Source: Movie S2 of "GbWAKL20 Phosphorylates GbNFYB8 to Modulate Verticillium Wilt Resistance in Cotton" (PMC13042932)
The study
The authors examine GbWAKL20, a wall-associated receptor-like kinase from the cotton Gossypium barbadense, and its role in the response to the fungus Verticillium dahliae. To see where the protein sits in cells, they express it transiently in Nicotiana benthamiana leaves by Agrobacterium infiltration.

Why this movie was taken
It is one of four time-lapse movies (S1-S4) of GbWAKL20-GFP in living leaf epidermal cells. The paper's localization images were taken by confocal microscopy three days after infiltration. Four panels: top left, red channel; top right, green channel (GbWAKL20-GFP); bottom left, transmitted light; bottom right, merge. The red signal is probably a co-expressed organelle marker; the paper used plasma membrane, Golgi, endoplasmic reticulum and nuclear markers, but which one is used here is not stated. Yellow arrows in the green panel stay at fixed positions; their meaning is not explained. No clock is visible and the frame interval is not given. Each panel has a red scale bar whose label is too small to read reliably.

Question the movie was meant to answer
Where is GbWAKL20-GFP in the cell, and does its distribution change over time?

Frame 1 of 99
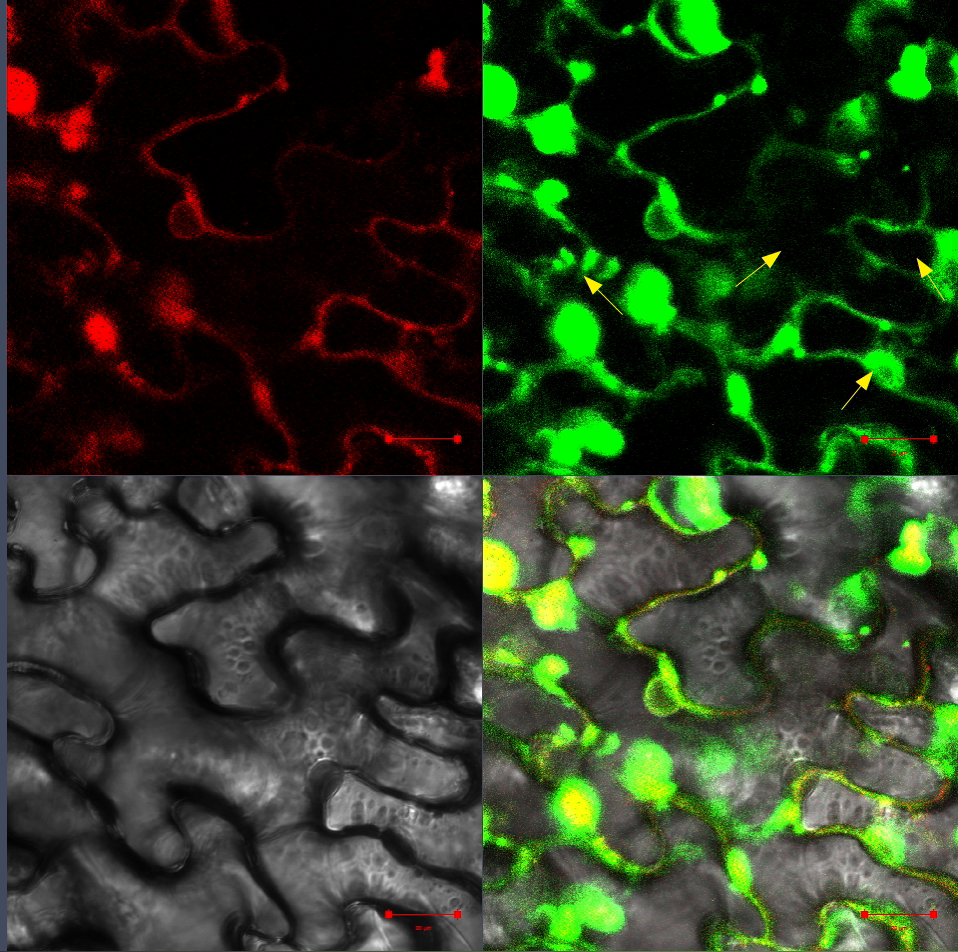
These are living pavement cells of a *Nicotiana benthamiana* leaf, interlocked like jigsaw pieces. In such cells a large central vacuole normally presses the cytoplasm into a thin layer against the wall, with pockets around the nucleus and mobile strands carrying ER and Golgi. A wall-associated receptor-like kinase is typically made at the ER, passes through the Golgi and reaches the plasma membrane, where its outer domain can sense the wall and its kinase can signal inward. The movie asks where GbWAKL20-GFP sits along this route and whether it moves.

GbWAKL20-GFP now follows the lobed cell margins, leaving the vacuole-filled interiors dark. Membrane and adjacent cortical cytoplasm cannot be separated here. One rounded compartment is ringed by both GFP and the probable marker, perhaps a nucleus with its envelope and surrounding ER. GFP also fills large bodies and smaller beads along the margins. These could be cytoplasmic pockets, swollen endomembranes or overexpression aggregates; saturation hides their internal structure. The marker is strong in some large bodies but weak in others, including the small cluster by the left arrow, so the overlap is incomplete. Two arrows point to nearly GFP-free areas. A single frame cannot show whether any of these pools is moving.

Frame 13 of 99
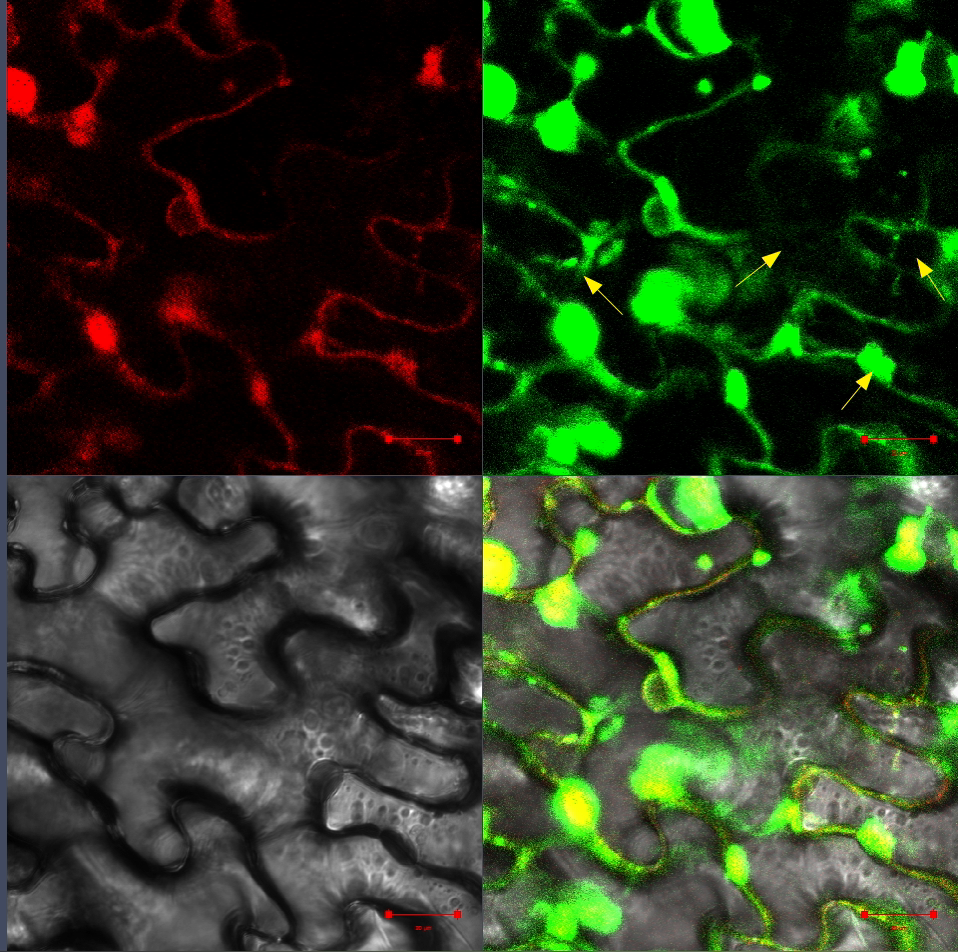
The cells are redistributing part of their GbWAKL20-GFP pool while the rest stays anchored. The walls and the ringed, nucleus-like compartment hold position, so the motion is intracellular rather than sample drift. By the left arrow, the beads rearrange into a branched cluster; the rounded body just above it shifts toward the cluster, shrinks, and has lost its separate outline by now. This could be joining, or flow through the optical plane. In the large cell above, one bead gradually leaves the margin and now sits over the interior, carrying weak marker signal with it, perhaps in a cytoplasmic strand or a thin layer over the vacuole.

Small puncta have also appeared near the right arrow, some with marker, so that arrow may point to mobile compartments. In other plant cells, actin and myosin drive such streaming of ER, Golgi and cytoplasm, and probably do so here. The mobility argues against all the beads being fixed aggregates, but does not demonstrate delivery to or retrieval from the plasma membrane.

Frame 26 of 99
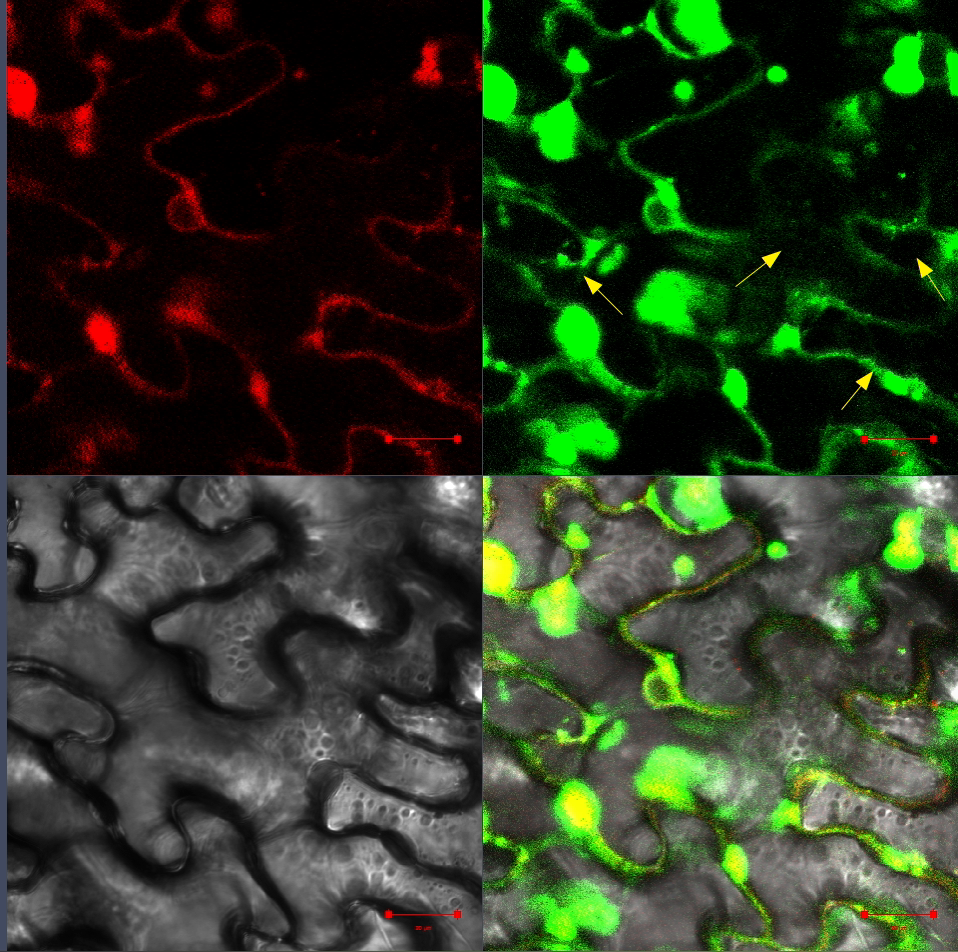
The cells are now carrying even large GFP-rich bodies along their cortex. The body by the lower-right arrow keeps its place for most of the interval, then quickly stretches and slides along the margin, leaving the arrow over a thin strip. Its marker signal elongates with it, so a shared pocket of cytoplasm or endomembrane is probably flowing; such deformation is harder to explain as one rigid aggregate.

By the left arrow, the branched cluster comes apart. Its oval side arm detaches, swings out against the large hazy body and is back beside the cluster at the end, carrying only faint marker. That makes out-and-back transport more likely than stable joining there, though passage through the optical plane remains possible.

In the upper cell, the interior bead drifts farther from the lobe tip, while another bead at that tip rounds up and leaves the margin on the neighbour's side, probably inside the neighbour. The nucleus-like compartment and most large bodies stay put, so mobility is local, probably actomyosin-driven, and still no evidence of endocytosis.

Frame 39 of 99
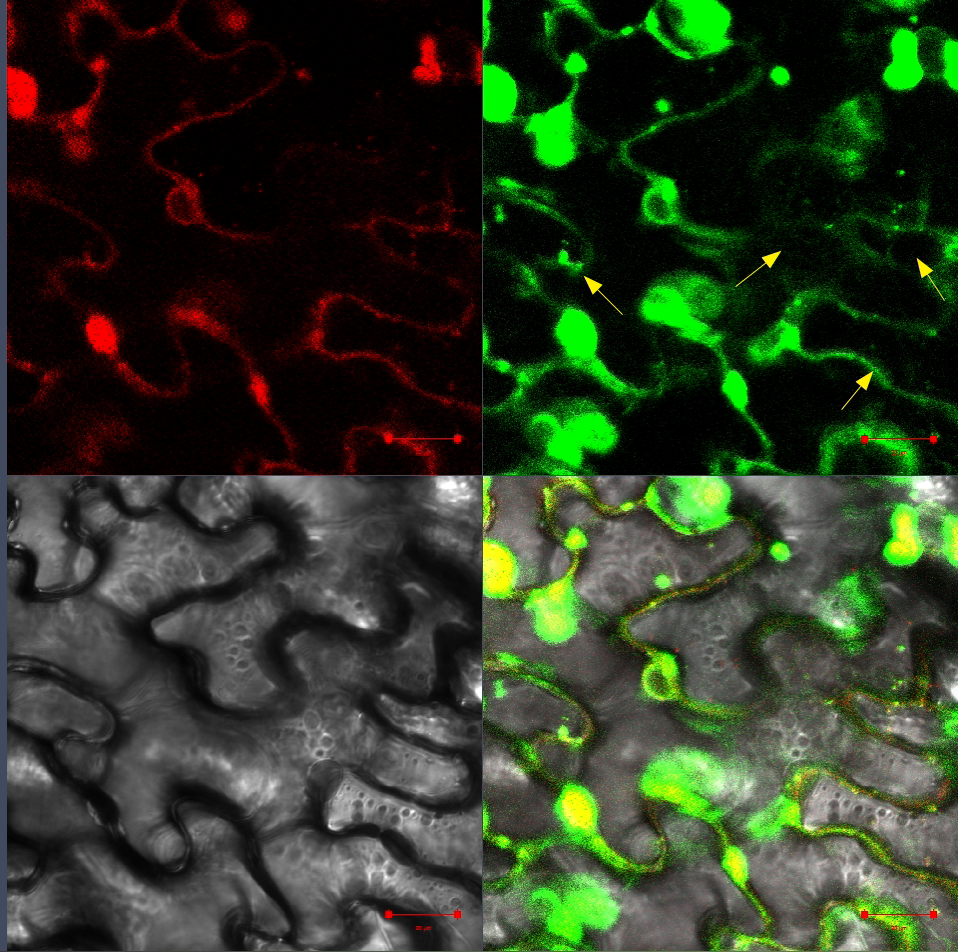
The cells keep moving GFP-rich cytoplasm or endomembrane along their margins, and the pockets change shape as they travel. The body that left the lower-right arrow continues along the same margin and probably exits the field; its marker swelling goes with it. A thin strip with both signals stays behind, so the motile pool is distinct from the persistent cortical or membrane layer.

By the left arrow, the oval body leaves the cluster a second time. It retreats toward the large hazy body, spreading and dimming on the way, and is lost by frame 36, while the cluster shrinks to a few beads. The repeated path supports real out-and-back movement, probably ending this time above or below the optical plane.

At the lobe tip where the lower-right arrow's margin begins, GFP spreads from a compact body into a tongue with little marker. The large hazy body late in the interval flattens against its margin, as does its marker, exposing a rounded, dimmer compartment, possibly a nucleus or a vacuole-indented pocket. The upper interior bead drifts on and looks smaller. The margins still hold GFP, with no sign of internalization.

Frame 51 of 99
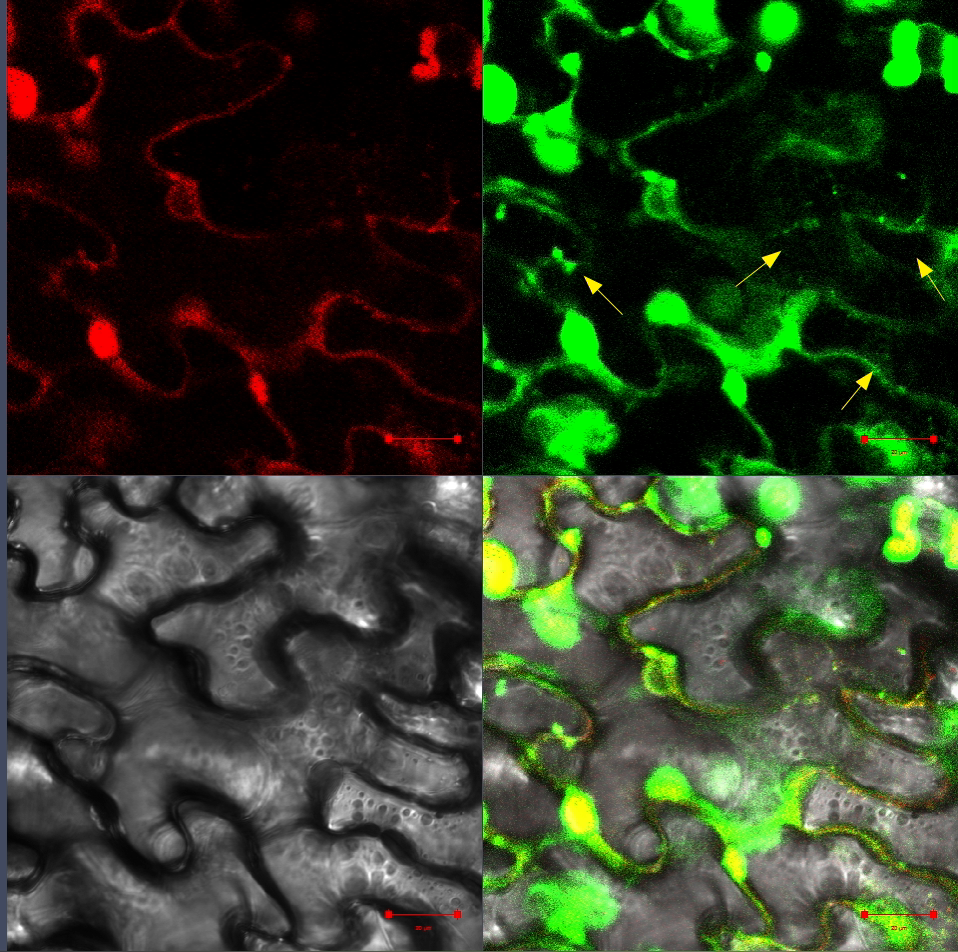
The cell with the flattened GFP-rich body now joins that body to the tongue at the neighbouring lobe tip. The tongue had already spread and holds its front, while the flattened body sends an arm along its margin to the wall junction; the remaining gap then fills into a smooth, continuous band that persists. Weak marker signal also fills the gap, so this is probably a cytoplasmic bridge rich in endomembrane, either a strand across the vacuole or a thin sheet over it. That fluid merging fits streaming within one cell better than rigid aggregates. The rounded compartment beside it stays dim, its identity unresolved.

The upper interior bead keeps its heading: it reaches the corner of the large cell's margin, follows the margin around it, and is lost as a separate bead beside the GFP body next to the nucleus-like compartment. It probably joined that pool of cytoplasm. The bead beyond the lobe tip returns to touch its margin. Fusion with the plasma membrane is not shown.

At the top, a rounded body separates from a larger one and takes the marker-rich core with it; the larger body dims inside. New puncta line up by the middle arrow, some with marker. The margins remain labelled.

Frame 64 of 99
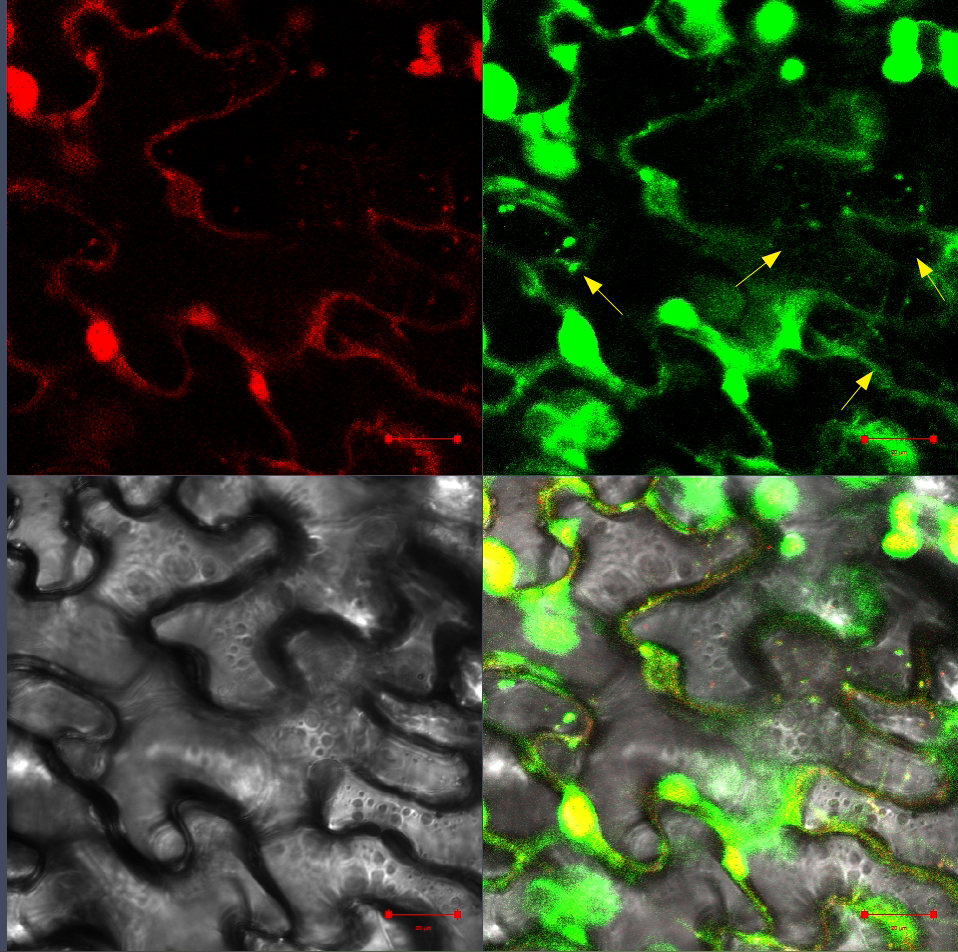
The cells now show a finer endomembrane layer near their surface: mobile puncta plus thin, net-like strands. By the middle arrow, the row of puncta breaks up, while a second string briefly runs from the tip of the small lobe beside it into the cell and then also scatters. Some puncta carry marker, so these may be Golgi or other vesicles moving along actin. Above the lower-right arrow, GFP and marker outline thin branching strands, probably cortical ER. The nucleus-like compartment fills in, and some margins broaden or fade, so a small focal shift probably exposes part of this layer.

By the left arrow, one bead separates from the cluster and rounds up. Beyond the upper lobe tip, the bead leaves the margin again and drifts into the neighbouring cell, so its earlier return was contact, not lasting merger. The cytoplasmic bridge persists, but the end made by the flattened body slides inward and the band partly splits into parallel strands, as expected of flowing cytoplasm. None of this shows endocytosis.

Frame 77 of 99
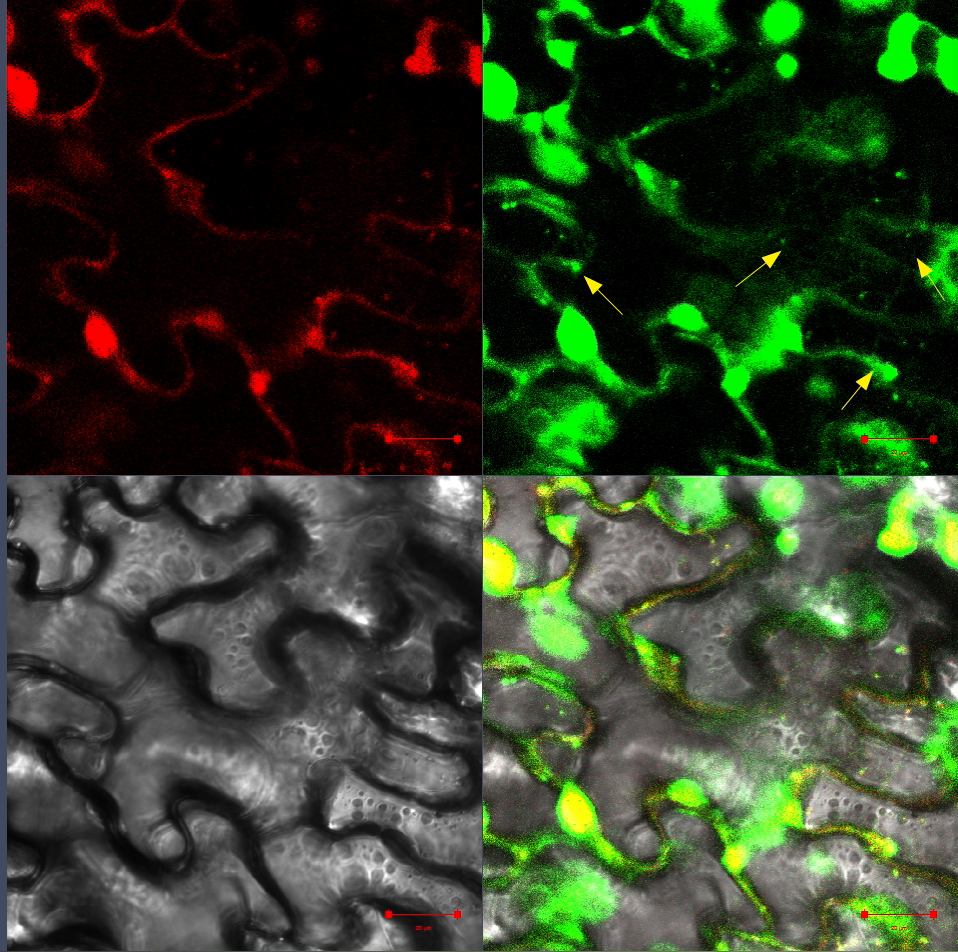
The cells are loading the margin by the lower-right arrow with a new GFP-rich pocket. It first shows as a small swelling upstream of the arrow, then grows, rounds up and slides along to the arrow tip. Marker signal accumulates and travels with it. The earlier body left along this margin in the same direction, so this probably is a recurrent streaming lane carrying endomembrane-rich cytoplasm. The arrow marks a place that empties and refills.

The cytoplasmic bridge thins meanwhile: the end made by the flattened body condenses into an oval body, joined to the rest only by slender strands, while the far end, at the lobe tip that sent out the tongue, stays full. A hazy, marker-poor body appears in the cell below, probably entering the optical plane.

By the left arrow, the separated bead disappears, and most puncta near the middle arrow fade. The nucleus-like compartment loses its ring and becomes a filled wedge, which weakens the nuclear reading unless focus has shifted to its surface. Cortical label persists, so pockets move without a clear shift in GbWAKL20's overall distribution.

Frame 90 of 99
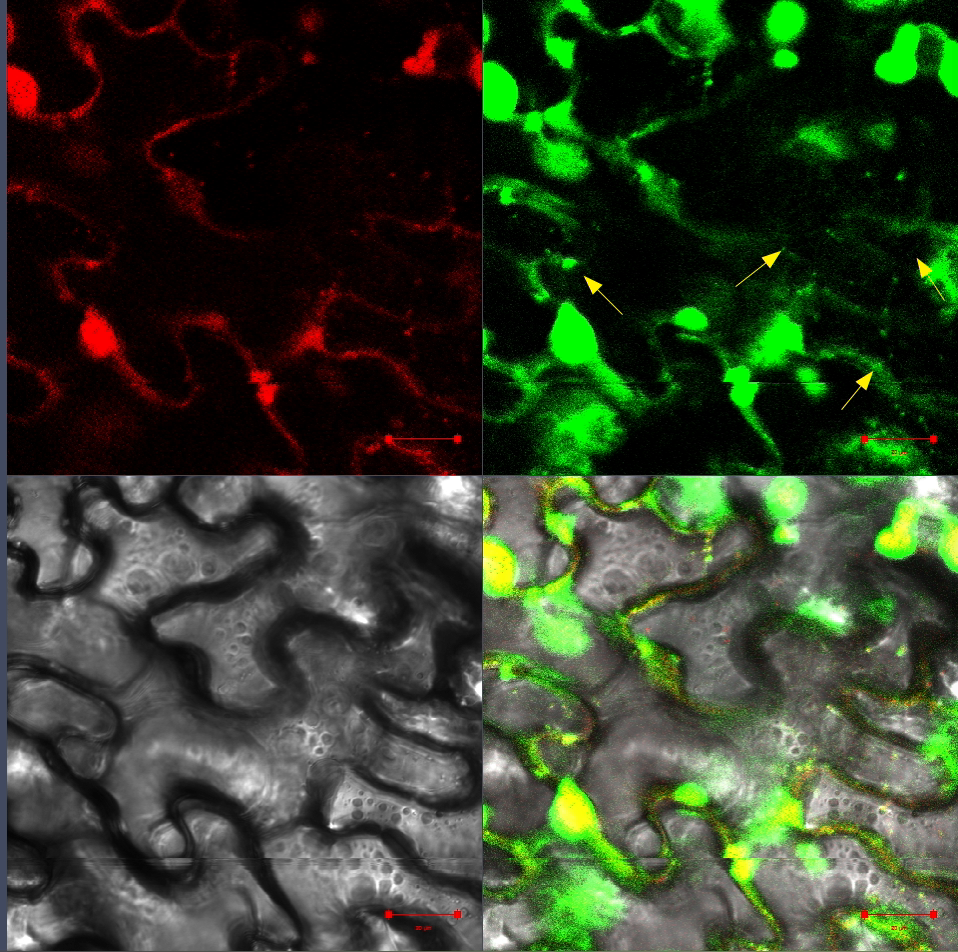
The cells empty the streaming lane by the lower-right arrow again. The GFP-rich pocket passes the arrow tip, shrinks and lifts off the margin toward the interior of the cell above, taking a marker spot with it, and is lost by frame 90; a diffuse, marker-bearing strip remains. This time the pocket leaves the lane sideways, and whether it then dispersed or left focus is open.

In the cell below, the marker-poor body brightens and swells as it nears the arrow, then shrinks and moves back beside the full end of the bridge, about half a scale bar away. It may be one body moving through the optical plane, or two. The oval body stays compact, with only thin strands beneath it, so the bridge has not refilled. In the upper right, a broad hazy GFP pool resolves into two patches.

Scattered puncta below the upper margin line up into a row by frame 85 and then brighten in both signals. The row keeps its place in successive images, so it is probably small endomembranes such as Golgi, or a beaded cytoplasmic strand, on a cytoskeletal track. The apparent cut through the wall-junction body is a scan jump, not fission. Cortical GbWAKL20-GFP persists, with no clear internalization.

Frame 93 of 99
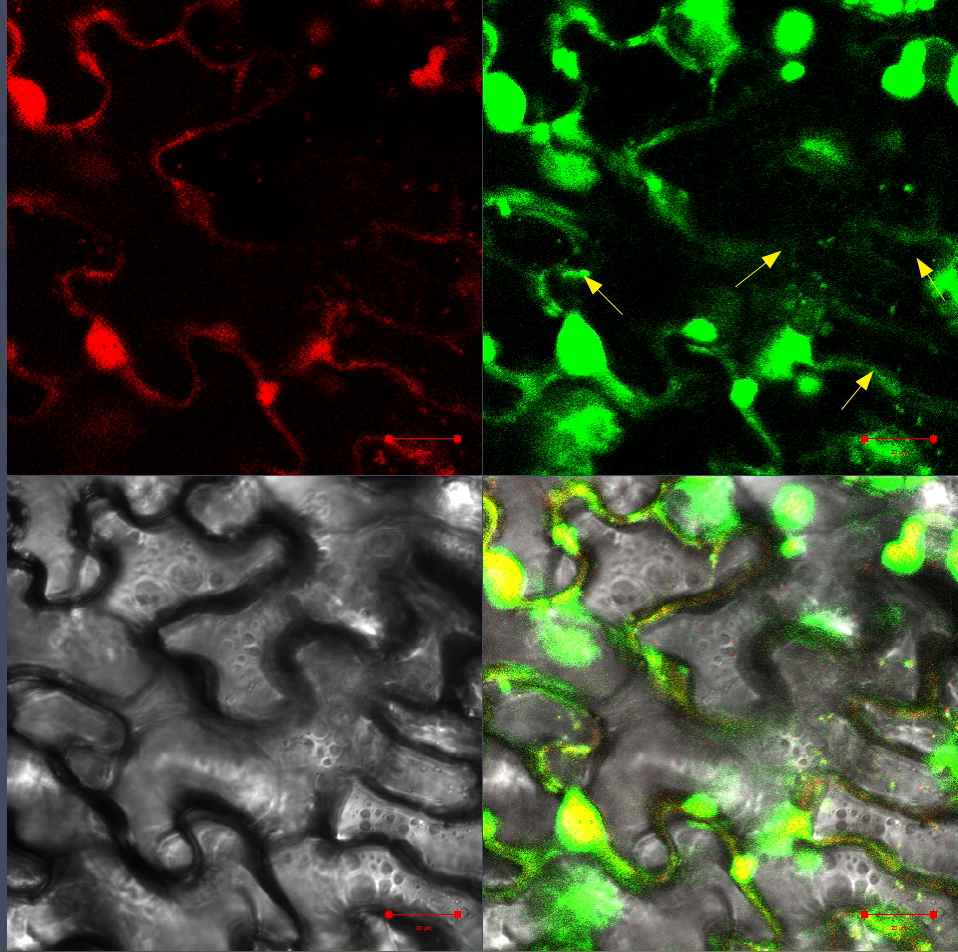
The cells mostly hold their GbWAKL20-GFP distribution. Walls, margins and large bodies have shifted together by about a sixth of the scale bar, so this is a sudden sample or stage jump, not streaming. The wall-junction body is whole again, and the apparently double body beside it is one rounded body, as expected if the previous image caught the jump partway through its scan.

Relative to the walls, the row of puncta below the upper margin has become a thinner, nearly continuous strand carrying GFP and marker, so a fine cytoplasmic or ER strand with moving swellings now seems the likelier reading. By the left arrow, the bead stretches into a short rod with matching marker signal, so it is probably deformable endomembrane or cytoplasm. It meets the arrow tip partly because the tissue has shifted.

The upper-right hazy pool narrows and its smaller patch fades, probably by leaving focus. The lower-right lane has not refilled, the oval body of the former bridge stays compact, and cortical GFP persists without visible internalization.

